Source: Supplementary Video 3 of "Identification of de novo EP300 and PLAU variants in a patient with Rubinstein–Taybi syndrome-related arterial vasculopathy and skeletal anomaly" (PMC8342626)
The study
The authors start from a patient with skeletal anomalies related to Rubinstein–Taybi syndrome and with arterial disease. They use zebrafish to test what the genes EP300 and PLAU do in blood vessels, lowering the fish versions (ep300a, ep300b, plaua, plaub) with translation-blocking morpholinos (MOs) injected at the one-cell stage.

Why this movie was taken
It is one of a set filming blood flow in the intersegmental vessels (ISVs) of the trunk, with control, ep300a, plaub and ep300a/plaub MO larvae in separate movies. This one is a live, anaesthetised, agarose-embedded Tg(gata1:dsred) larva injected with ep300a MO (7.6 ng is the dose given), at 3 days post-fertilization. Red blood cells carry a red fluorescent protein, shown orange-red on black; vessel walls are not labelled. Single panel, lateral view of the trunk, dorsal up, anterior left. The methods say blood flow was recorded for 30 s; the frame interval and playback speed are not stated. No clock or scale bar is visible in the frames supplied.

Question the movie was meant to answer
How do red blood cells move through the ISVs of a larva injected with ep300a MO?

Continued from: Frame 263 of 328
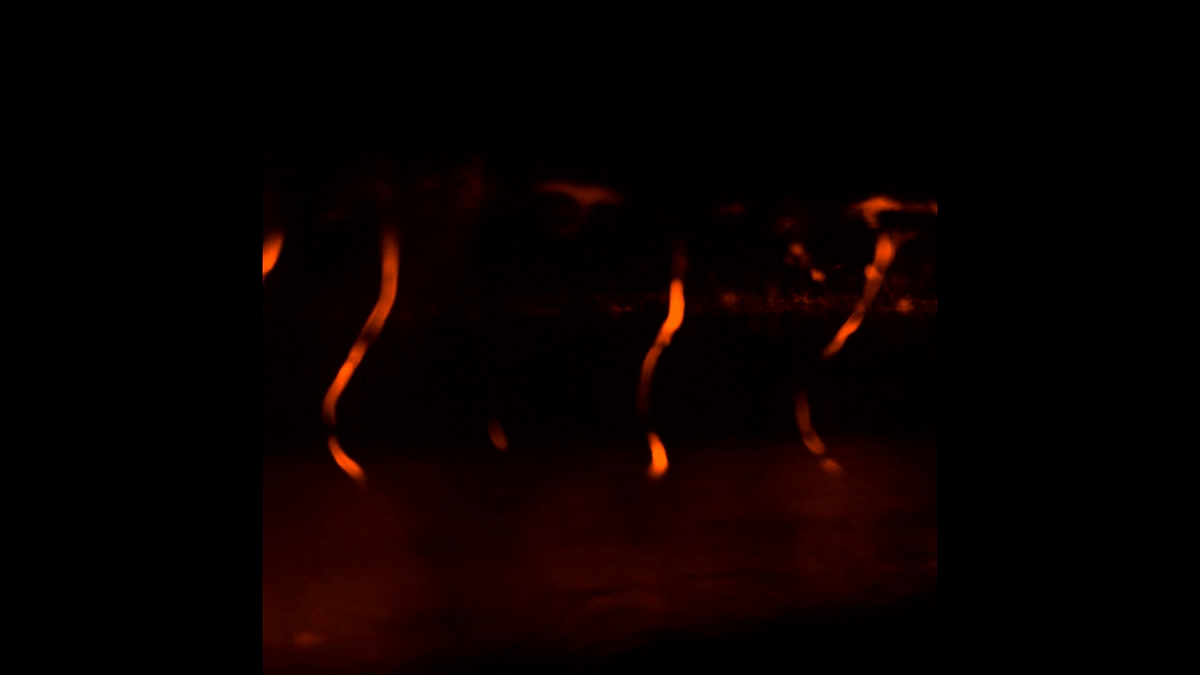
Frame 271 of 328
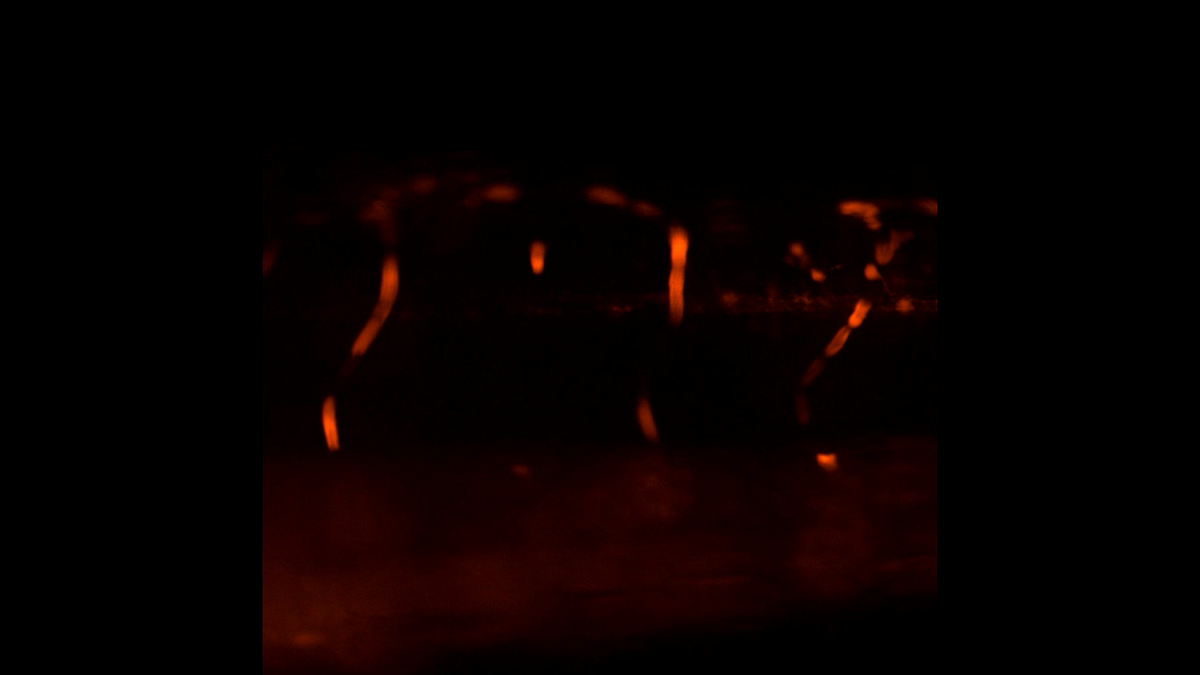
A second heartbeat repeats the sequence and gives little support for a delay between artery and vein. In the first and third ISVs, the streaked red cells slow, shorten to separate ovals, then stretch again as they surge dorsally. In both venous ISVs, cells creep and then step forward within about a frame of that surge, so the pulse crosses the network in a small part of a beat. The broad oval joins the posterior ISV's single-file train, and the fixed knob stands alone once it passes.

The second ISV's last cell leaves past the ventral turn, and a bright cell enters dorsally, so its sparse supply was again temporary. This cell came through the narrow side branch from the third ISV's stream; the first ISV's output turns off further anteriorly and does not reach that branch.

The elongated cell parked between the third and posterior ISVs disappears as an out-of-focus cell sweeps past beneath it. It may have been carried off or shifted out of focus, after creeping only about one cell length or so since early in the film. At the posterior fork, a smaller cell now hangs over the apex while others pass.

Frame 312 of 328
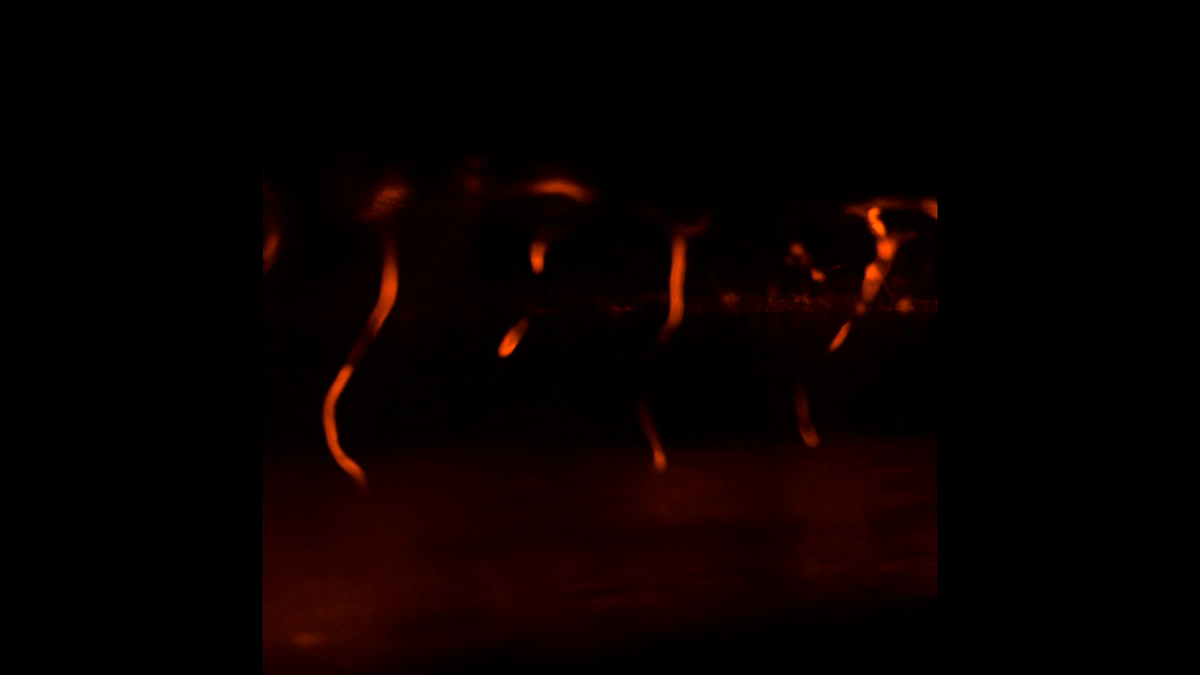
The second ISV is supplied again, but its flow falls to less than half its usual speed late in the interval. The bright red cell that had just entered descends to the ventral turn and drains, a follower reaches mid-vessel, and a third enters dorsally. The follower then creeps for about three beats while the posterior ISV keeps its pace. Over the same frames a red cell straddles the mouth of the narrow side branch, drawn into a long thread with one end in the branch and the other in the main vessel. It probably throttles the feed until it pulls free, though the match does not prove cause.

The small cell hanging at the posterior fork lets go after about three beats and descends. The posterior ISV drains its train, thins in mid-vessel, then refills; a chain of cells runs from the dorsal longitudinal vessel through the fork and past the fixed knob, so this route remains open.

The arterial ISVs alternate between separate cells and streaks, and the first ends densely filled. Atop the third, one cell straddles the split between the anterior and posterior dorsal paths. Perfusion persists in all four ISVs after ep300a MO.

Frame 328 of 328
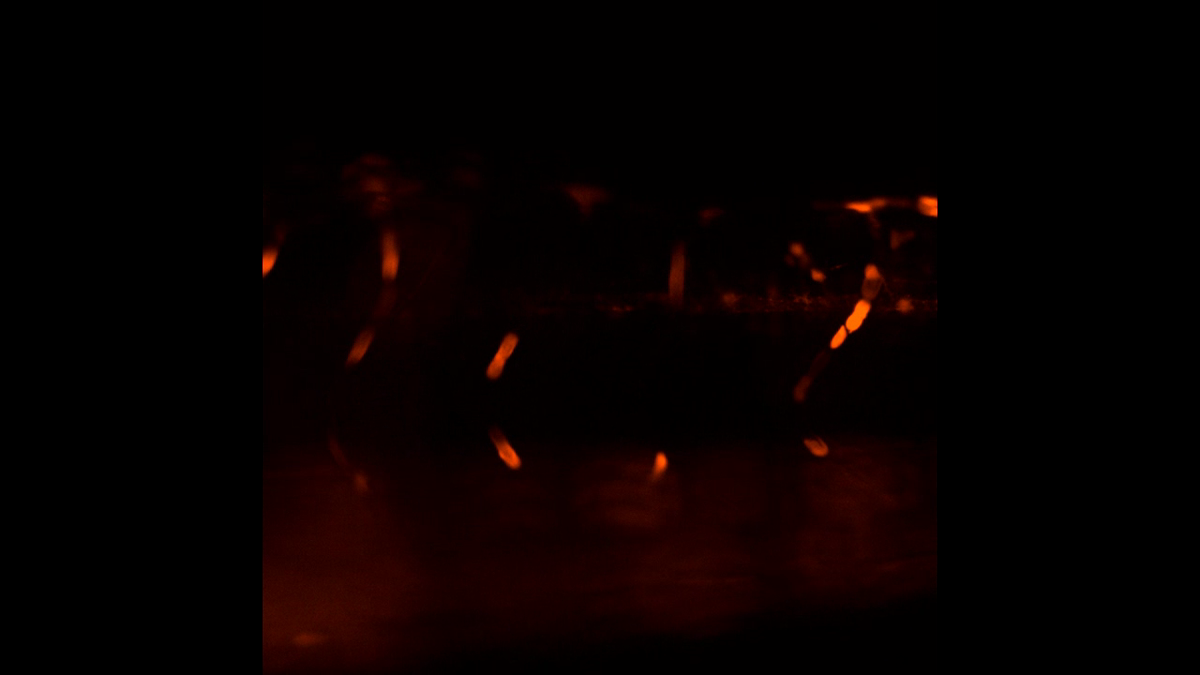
Red cells still pass through all four ISVs, with the two venous ones draining steadily. In the second ISV, flow recovers: a leading cell reaches the ventral turn, and two cells behind it close up into one elongated body and follow at fairly constant spacing, as expected if one plasma column carries them. No clear cell enters behind them, so the supply is thinning again.

In the posterior venous ISV, the bright oval clears the fork, closes up behind a narrower cell and descends with it, while cells keep leaving at the ventral turn. The dorsal knob reappears once the oval passes, again fitting a fixed body.

The first ISV's dense train gives way to a few short cells, and the third carries cells almost singly, most sweeping anteriorly. The cell that straddled its top has slipped posteriorly and nearly stopped in the same quiet link where another was parked before. The film thus shows open, pulsatile ISV circulation after ep300a MO. In the paper's control movie, cells descend venous ISVs roughly 3.5 to 6 times further between images, so this larva's venous flow is slow, if both movies share a frame interval and magnification.

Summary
The heart drives DsRed-labelled red cells through a loop of narrow vessels in this ep300a MO larva. The first and third ISVs are arterial: cells climb them in roughly two heartbeats, as compact ovals in slow phases and long streaks in fast ones. The second and most posterior ISVs are venous; cells descend in smaller steps, taking about five to six beats. All surge with one period, about six frames, nearly in phase. If the 300 distinct images span the stated 30 s, that is about 109 beats per minute.

The third ISV sends cells anteriorly along the dorsal longitudinal vessel. Some enter the second ISV through a narrow side branch; others meet the first ISV's output and sink out of focus, probably into a vessel on the other side of the trunk. The posterior ISV is fed at a separate fork.

Red-cell supply fluctuated while circulation continued. The second ISV nearly emptied by frame 39, held three cells at frame 95, was sparse at 259–263 and refilled by 312. The posterior ISV thinned by 95 and refilled by 136. The third ISV's input thinned near 218 and recovered by 259. All four ISVs carried cells at frame 328. One cell stayed almost parked in the dorsal longitudinal vessel between the third and posterior ISVs from about frame 37 to 270.

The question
Red cells pass through all four main ISVs, mostly in single file, with pulsatile ascent in two arteries and gentler descent in two veins. No ISV stopped; hold-ups at the posterior fork and at the second ISV's side branch cleared within a few beats.

Venous flow is slow. In the paper's control movie, cells descend venous ISVs roughly 3.5 to 6 times further between images, in vessels of similar length. This assumes both movies, each with 300 distinct images, share a frame interval and magnification. Control arterial cells often move too far between images to compare. One larva each agrees with the authors' description of slow flow but does not establish a phenotype or its cause.

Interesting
The second ISV's flow fell to less than half its usual speed around frames 303–311, while a red cell was drawn into a thread across the mouth of its feeding branch; a milder case came around 218–226. Narrow feeds may let single cells throttle a vein. The coincidence is clear in these two episodes, but branch occupancy does not track speed reliably over the whole film. Labelled walls plus a plasma tracer, in control and MO larvae, would test this and whether the branch is narrower after knockdown.

The cell parked in the dorsal longitudinal vessel suggests a low-flow zone between two arterial inputs. Its near-arrest is certain, the pressure balance a guess. Tracer beads would show whether plasma moves there, and controls whether such zones are normal.

Arterial surges led venous ones by only about 0.3 image, a twentieth of a beat, too little to read as wall compliance at this sampling. High-speed, timestamped imaging with heart recording would measure the delay.

Branched and knob-like DsRed bodies stay fixed beside the dorsal part of the posterior ISV. The knob bears a thin process, so neurons with ectopic reporter expression are likely, though macrophages or autofluorescent cells remain possible. Fixed bodies also appear in the control movie, so they are probably not due to the MO. A neuronal reporter and non-transgenic siblings would decide.

